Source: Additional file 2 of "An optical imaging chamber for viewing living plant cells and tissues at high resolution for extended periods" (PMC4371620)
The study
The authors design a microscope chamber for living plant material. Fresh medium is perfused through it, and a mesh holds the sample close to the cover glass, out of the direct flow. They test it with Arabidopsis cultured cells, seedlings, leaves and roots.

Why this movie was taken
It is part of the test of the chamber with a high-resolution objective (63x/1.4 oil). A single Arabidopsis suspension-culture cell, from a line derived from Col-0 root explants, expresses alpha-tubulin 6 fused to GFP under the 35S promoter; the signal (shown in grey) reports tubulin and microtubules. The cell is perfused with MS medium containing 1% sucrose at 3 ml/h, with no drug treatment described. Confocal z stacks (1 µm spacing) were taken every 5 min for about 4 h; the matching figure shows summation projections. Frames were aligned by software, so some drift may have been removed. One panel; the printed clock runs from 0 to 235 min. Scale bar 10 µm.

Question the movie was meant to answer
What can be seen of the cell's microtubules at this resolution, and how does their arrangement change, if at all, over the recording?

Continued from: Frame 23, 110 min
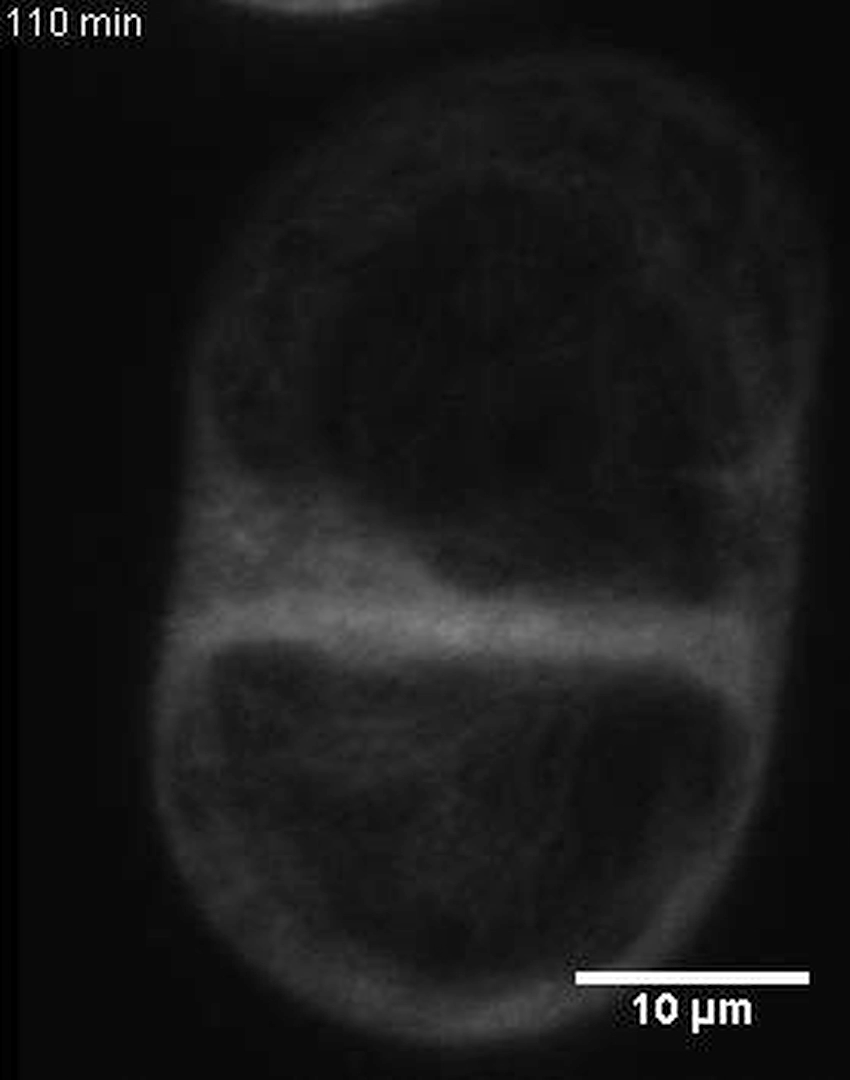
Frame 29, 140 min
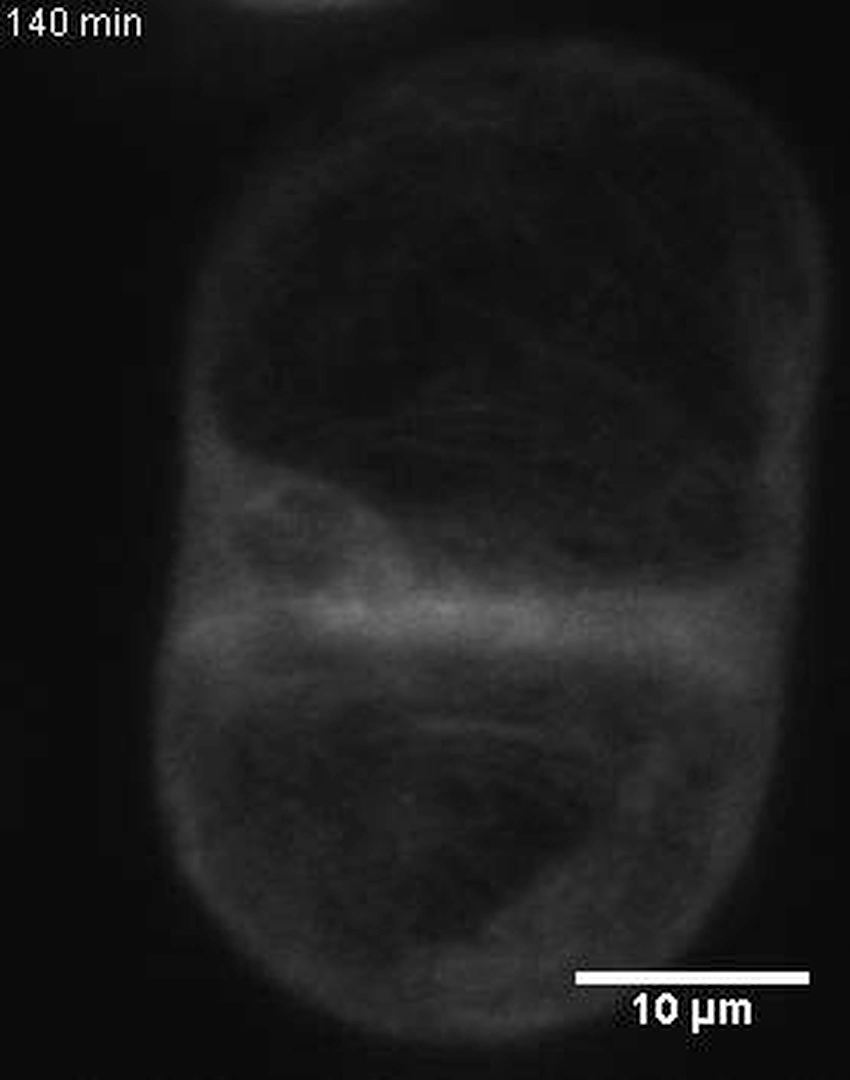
The daughters are staying in interphase with a fine, sparse cortical array, which changes direction in the lower daughter while cytoplasm continues to shift around the vacuoles. The lower daughter's fine texture leans toward the parent cell's long axis at 110-120 min and is mixed at 125-135 min. By 140 min it leans toward the direction of the cross wall, where a gently curved bundle about 7 µm long also lies. In the upper daughter, long thin fibres run mostly oblique around 120-125 min; by 140 min several near the cross wall lie more nearly transverse. These are probably cortical microtubules growing, shrinking and bundling, but one frame of transverse fibres is not yet lasting alignment, and vacuole edges may add to the earlier long-axis bias.

Beside the cross wall, the upper daughter's wedge has become a rounded dome. By 140 min it encloses a dim oval about 4-5 µm across with a tubulin-rich edge, a better candidate for the nucleus than the earlier ring, although a small vacuole would also exclude tubulin.

The boundary band persists, supporting a stable partition. Strands crossing the lower daughter at 115 min were gone by 120 min, again fitting mobile cytoplasm.

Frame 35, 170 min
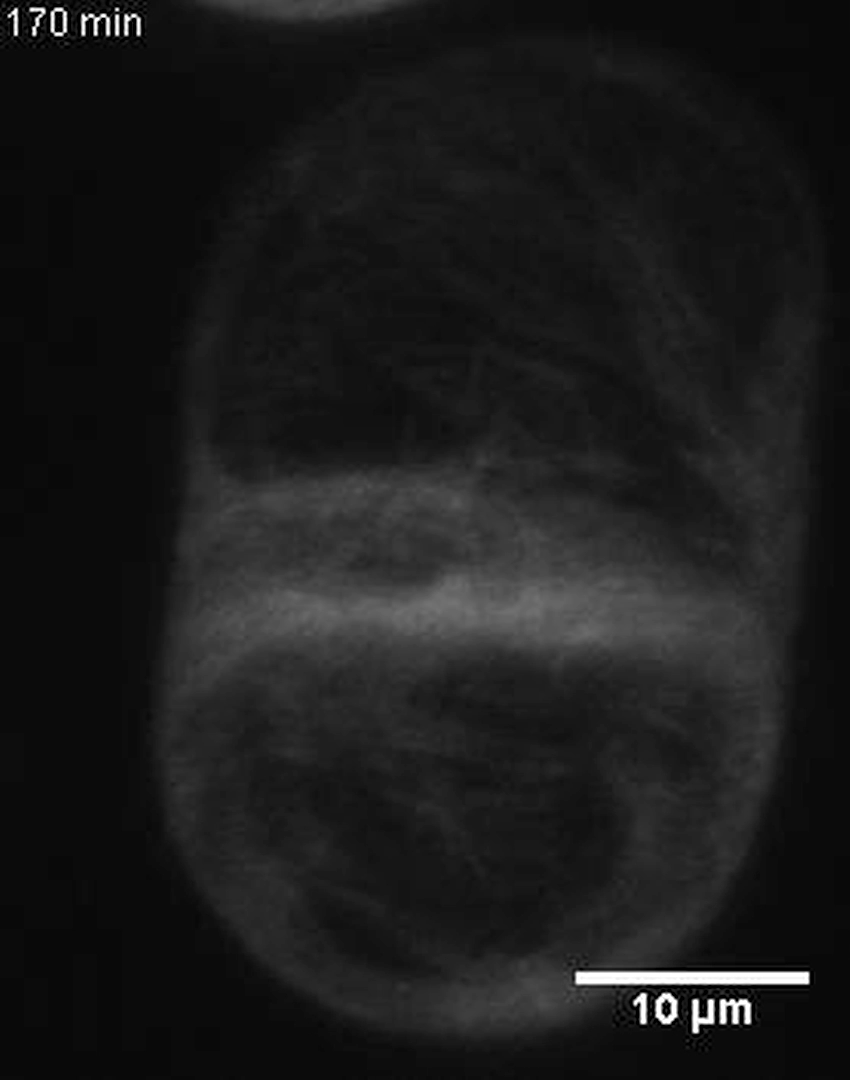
The daughters remain in interphase, turning over a sparse array while their cytoplasm is reshaped around the vacuoles. The upper daughter's dim oval has persisted beside the cross wall throughout, always within tubulin-rich cytoplasm. That strengthens the case for a nucleus, though without a DNA marker a small vacuole remains possible. Its brightest edge shifted along the vacuole-facing side, probably perinuclear microtubules, cytoplasm squeezed against the vacuole, or both. By 170 min the dome has flattened into a layer about 5 µm thick, and its bulk has shifted about 3-4 µm along the cross wall, away from the corner the phragmoplast reached last.

The lower daughter's 7 µm bundle was gone by 145 min, yet its array kept leaning toward the cross wall's direction in most frames. By 170 min most of its fibres run within about 20° of the cross wall, with a few steeper ones. Single bundles thus come and go while the bias persists, as expected if dynamic cortical microtubules are being replaced within a loosely ordered array. In the upper daughter, oblique fibres recur from 160 min and are plentiful by 170 min, although the thicker oblique streaks toward the side wall may be cytoplasmic strands. One such strand crossed the lower daughter at 155 min and was gone by 160 min.

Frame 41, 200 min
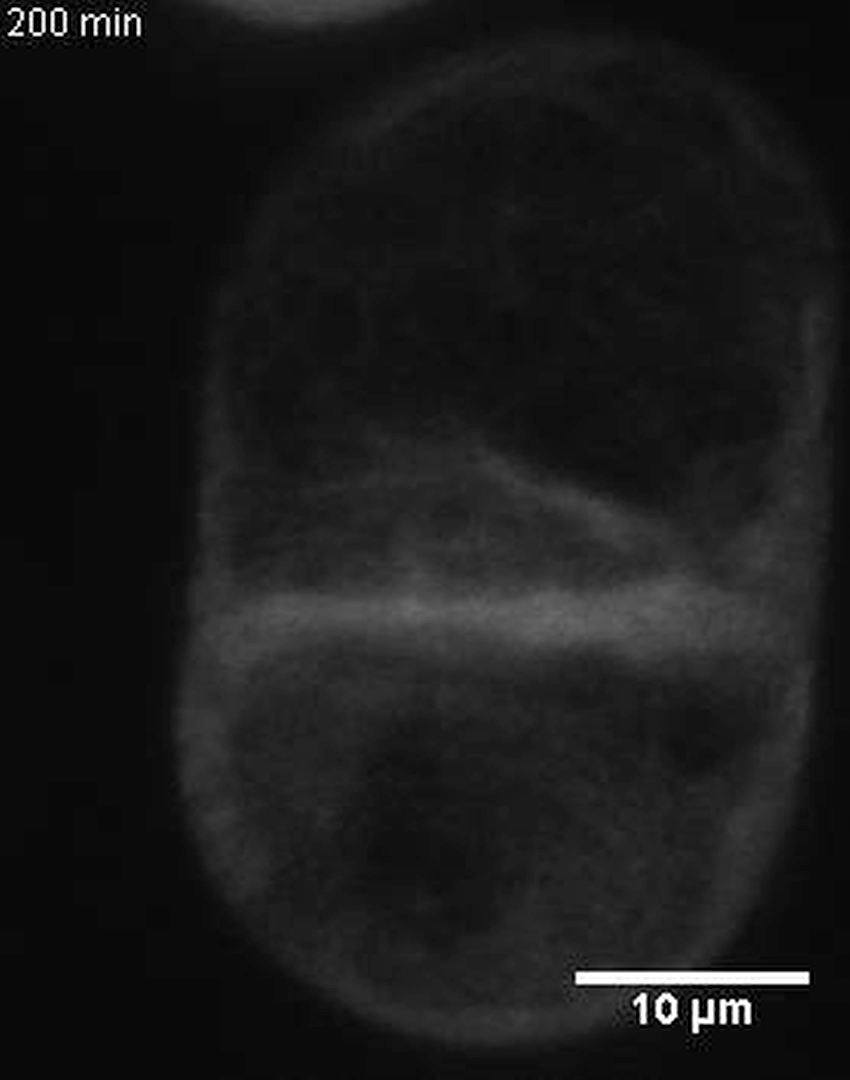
The daughters remain in interphase, and the main activity is cytoplasm being redistributed around the vacuoles rather than a new microtubule array being built. In the upper daughter, the mound beside the cross wall keeps travelling along it: its bulk shifts another 3 µm toward the side wall that the phragmoplast reached first. The dim oval inside lengthens to more than 10 µm by 180 min, and by 200 min it is a wedge-shaped region under a sloping tubulin-rich edge about 10 µm long. Such reshaping weakens my earlier nuclear reading: much of the dim region is probably vacuole or thin cytoplasm, though a nucleus could be carried within the moving mass. The sloping edge is probably cytoplasm pressed against the main vacuole, perhaps carrying microtubules.

In the lower daughter, cytoplasm thickens at one corner of the cross wall by 180 min. A curved strand spans the cell at 185 min and is gone by 190 min.

Fine cortical fibres are visible at 175-180 min and then become faint. The lower daughter's lean toward the cross wall's direction disappears at 190-195 min and is partly back by 200 min; the upper daughter shows no steady direction. Depolymerisation, bleaching or the stack missing the cortical face could all explain the fading. The boundary band persists at about 3 µm, so the partition holds.

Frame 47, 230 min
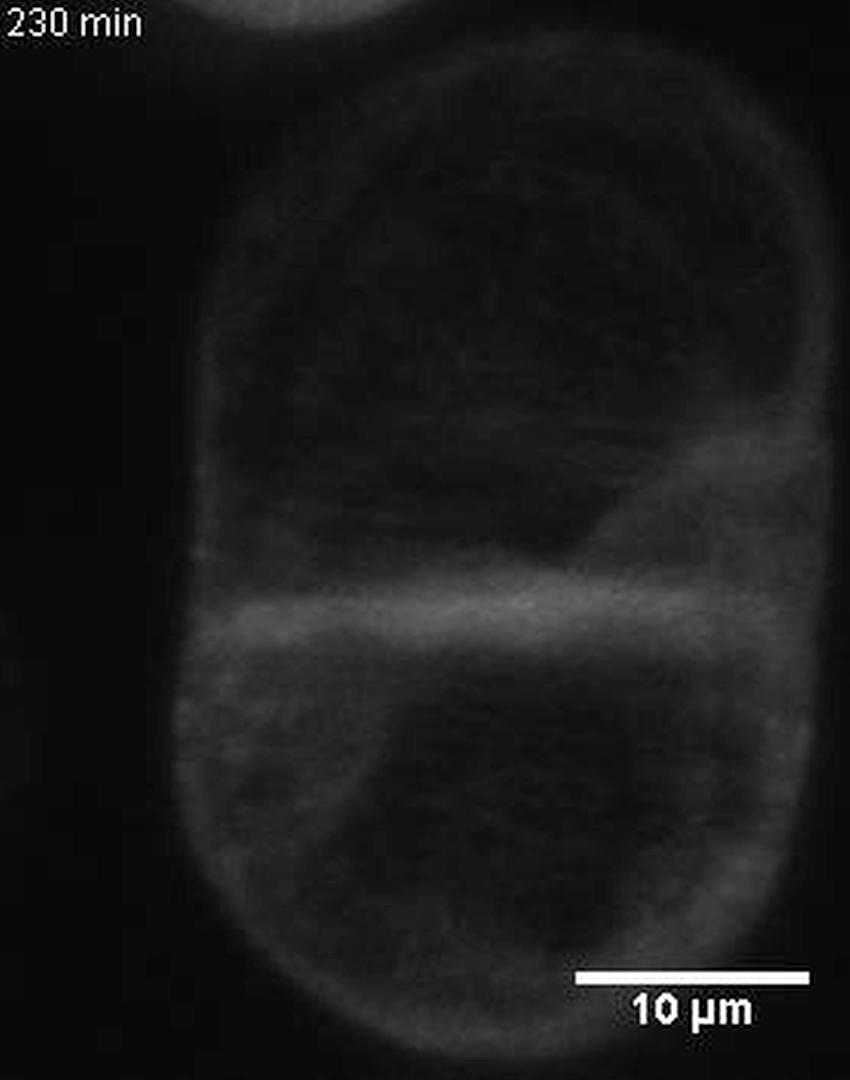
The upper daughter has moved its tubulin-rich cytoplasm into the corner opposite the one where it lay at 140 min, and both daughters' cortical arrays are becoming more aligned. The bulk of this cytoplasm shifts a further 5 µm along the cross wall and by 205-210 min fills the corner beside the side wall that the phragmoplast reached first. There it surrounds a dim oval about 5-6 µm across, which stays through 220 min; its edge loosens by 225 min and is hardly visible by 230 min in a smooth-edged wedge. A compact body of steady size, carried with cytoplasm along the wall, partly revives the nuclear reading, but a small vacuole still fits.

The lower daughter's vacuole looks rounded at 205-210 min, with cytoplasm pressed around it; by 230 min cytoplasm has gathered along one flank.

Fine fibres become clearer again, so the fading at 200 min was not lasting microtubule loss. From 215 min the upper daughter's fibres lie at a shallow tilt, about 10-20° from the cross wall. The lower daughter's turn from oblique at 215 min to nearly parallel with the cross wall at 225-230 min, its tightest alignment so far. The tilt and its presence in both daughters make scan-line noise an unlikely sole cause. This could be the start of transverse alignment. The boundary band persists, fitting a stable partition.

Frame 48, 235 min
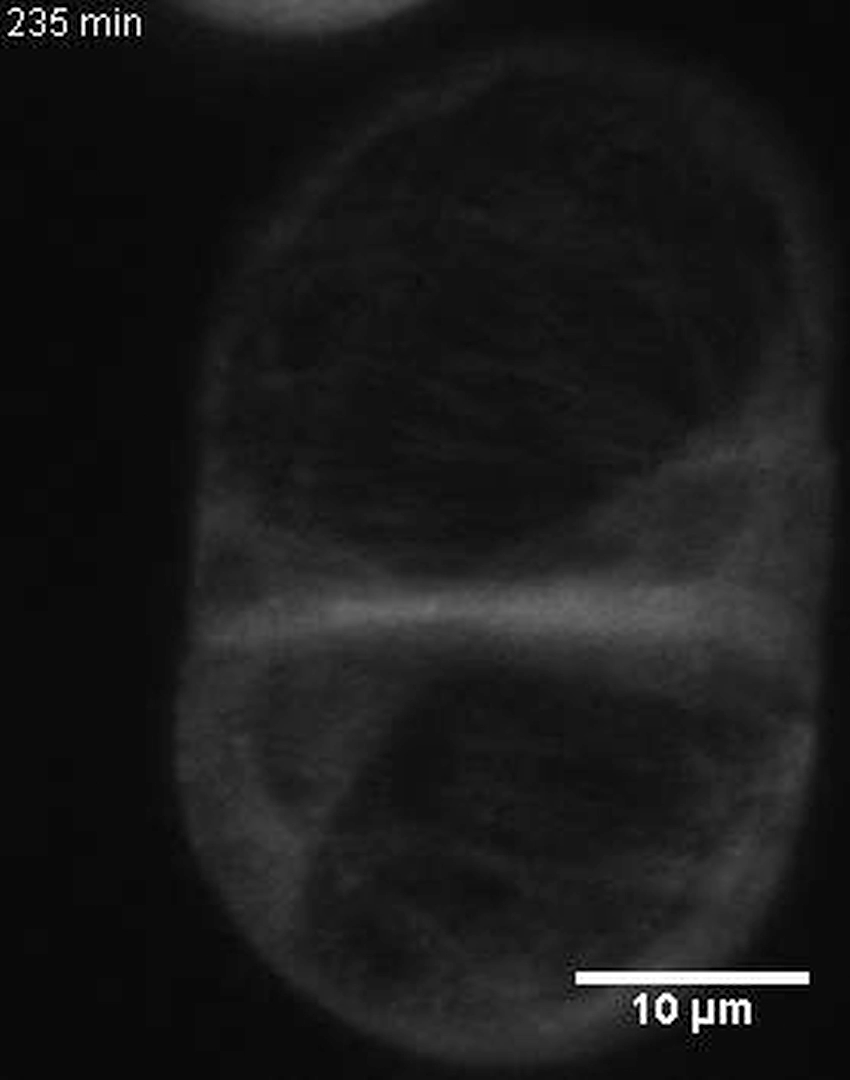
The daughters end the recording in interphase, still moving cytoplasm around their vacuoles, with sparse cortical arrays that now lean toward transverse. In the upper daughter, fine fibres keep the shallow tilt of the preceding frames, about 10-20° from the cross wall. The lower daughter's faint fibres, some curved, also run mostly within about 20° of it. The two arrays therefore share a direction at the end, but this has held for only about 20 min in the upper daughter, so it is an emerging bias rather than proven lasting alignment.

Cytoplasm along the lower daughter's flank has sharpened around a dim, tapering region about 4-5 µm wide, beside the cross wall. In the upper daughter, a dim patch is clearer within the corner wedge, which has not moved on. Each could be a nucleus, but small vacuoles remain possible.

The boundary band still spans wall to wall, locally narrowed to about 2 µm where vacuoles probably press on the cytoplasm. Across the movie, the perfused cell completed its mitotic arrays within about 75 min, then kept sparse, changing interphase microtubules.

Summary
This plant cell has no centrosomes, so it rebuilt one tubulin pool into successive microtubule arrays, each doing a different job. At 0 min a lens-shaped prospindle or early spindle held much of the signal. By 5 min it was a barrel with a dark midline, probably metaphase. At 10-15 min the tubulin-poor daughter chromosome regions separated, and the microtubules between them formed a phragmoplast.

Lying off-centre, the phragmoplast reached the near wall by about 25-30 min. It then crossed the cell as a compact cluster at roughly 0.25-0.3 µm/min, growing in front and disassembling behind, and met the far wall at 55-60 min. Its remnant was gone by 75 min. The cell plate was unlabelled, but a persistent wall-to-wall band supports completed cytokinesis.

From about 80 min both daughters carried faint, sparse cortical fibres. In the lower daughter these leaned toward the parent cell's long axis until about 120 min, then toward the cross wall's direction in most frames from 140 min. The upper daughter's fibres changed direction often, but from 215 min both daughters shared a shallow, nearly transverse tilt. Meanwhile cytoplasm shifted around probable vacuoles. The upper daughter's tubulin-rich mound, possibly holding the nucleus, moved about 11 µm along the cross wall from one corner to the other (140-220 min).

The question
The movie answers the question partly. It shows clearly that the microtubules reorganise: spindle (5 min), early phragmoplast (15-20 min), polarised expansion (30-60 min), disassembly (60-75 min), then interphase arrays (80-235 min). Bundles and the outlines of arrays are resolved, with fine cortical fibres at 120-125, 170 and 215-235 min. Individual microtubule dynamics are not resolved: 5 min intervals are too long to follow single ends, and summed depth merges cortical layers with cytoplasm. Saturation hides the phragmoplast midline at 20 min. A nearly transverse bias emerges late, but the recording ends too soon to show that it lasts. Completed division suggests that the chamber supports a living, cycling cell, but one cell without a control cannot show that timing is normal.

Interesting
1. The phragmoplast grew one-sidedly, reaching the near wall about 30 min before the far one. Off-centre placement, perhaps imposed by the vacuole, could let one side anchor early. I am confident of the asymmetry, not its cause. Imaging FM4-64 or a cell-plate marker in many cells would relate spindle position to attachment time.

2. The phragmoplast stretched to about 8-9 µm and hollowed by 50 min, then lost its rear by 60 min. Disassembly may come in bursts as stretches of plate mature. I am moderately sure of the pattern, though depth summation could distort it. Faster 3D imaging with plate and MAP65-3 markers, with and without taxol, would test this.

3. The cortical arrays moved toward a transverse bias within about 2.5 h of division, earlier in the lower daughter than in the upper. In root cells, arrays are mixed after cytokinesis and become transverse as cells begin to elongate (PMC5997327); a similar course is possible here. My confidence is moderate for the lower daughter and lower for the upper, because vacuole edges, scan-line noise and focus affect the measured direction. Longer recordings of single cortical planes in many cells, with a nuclear marker to follow the moving mound, would test this.

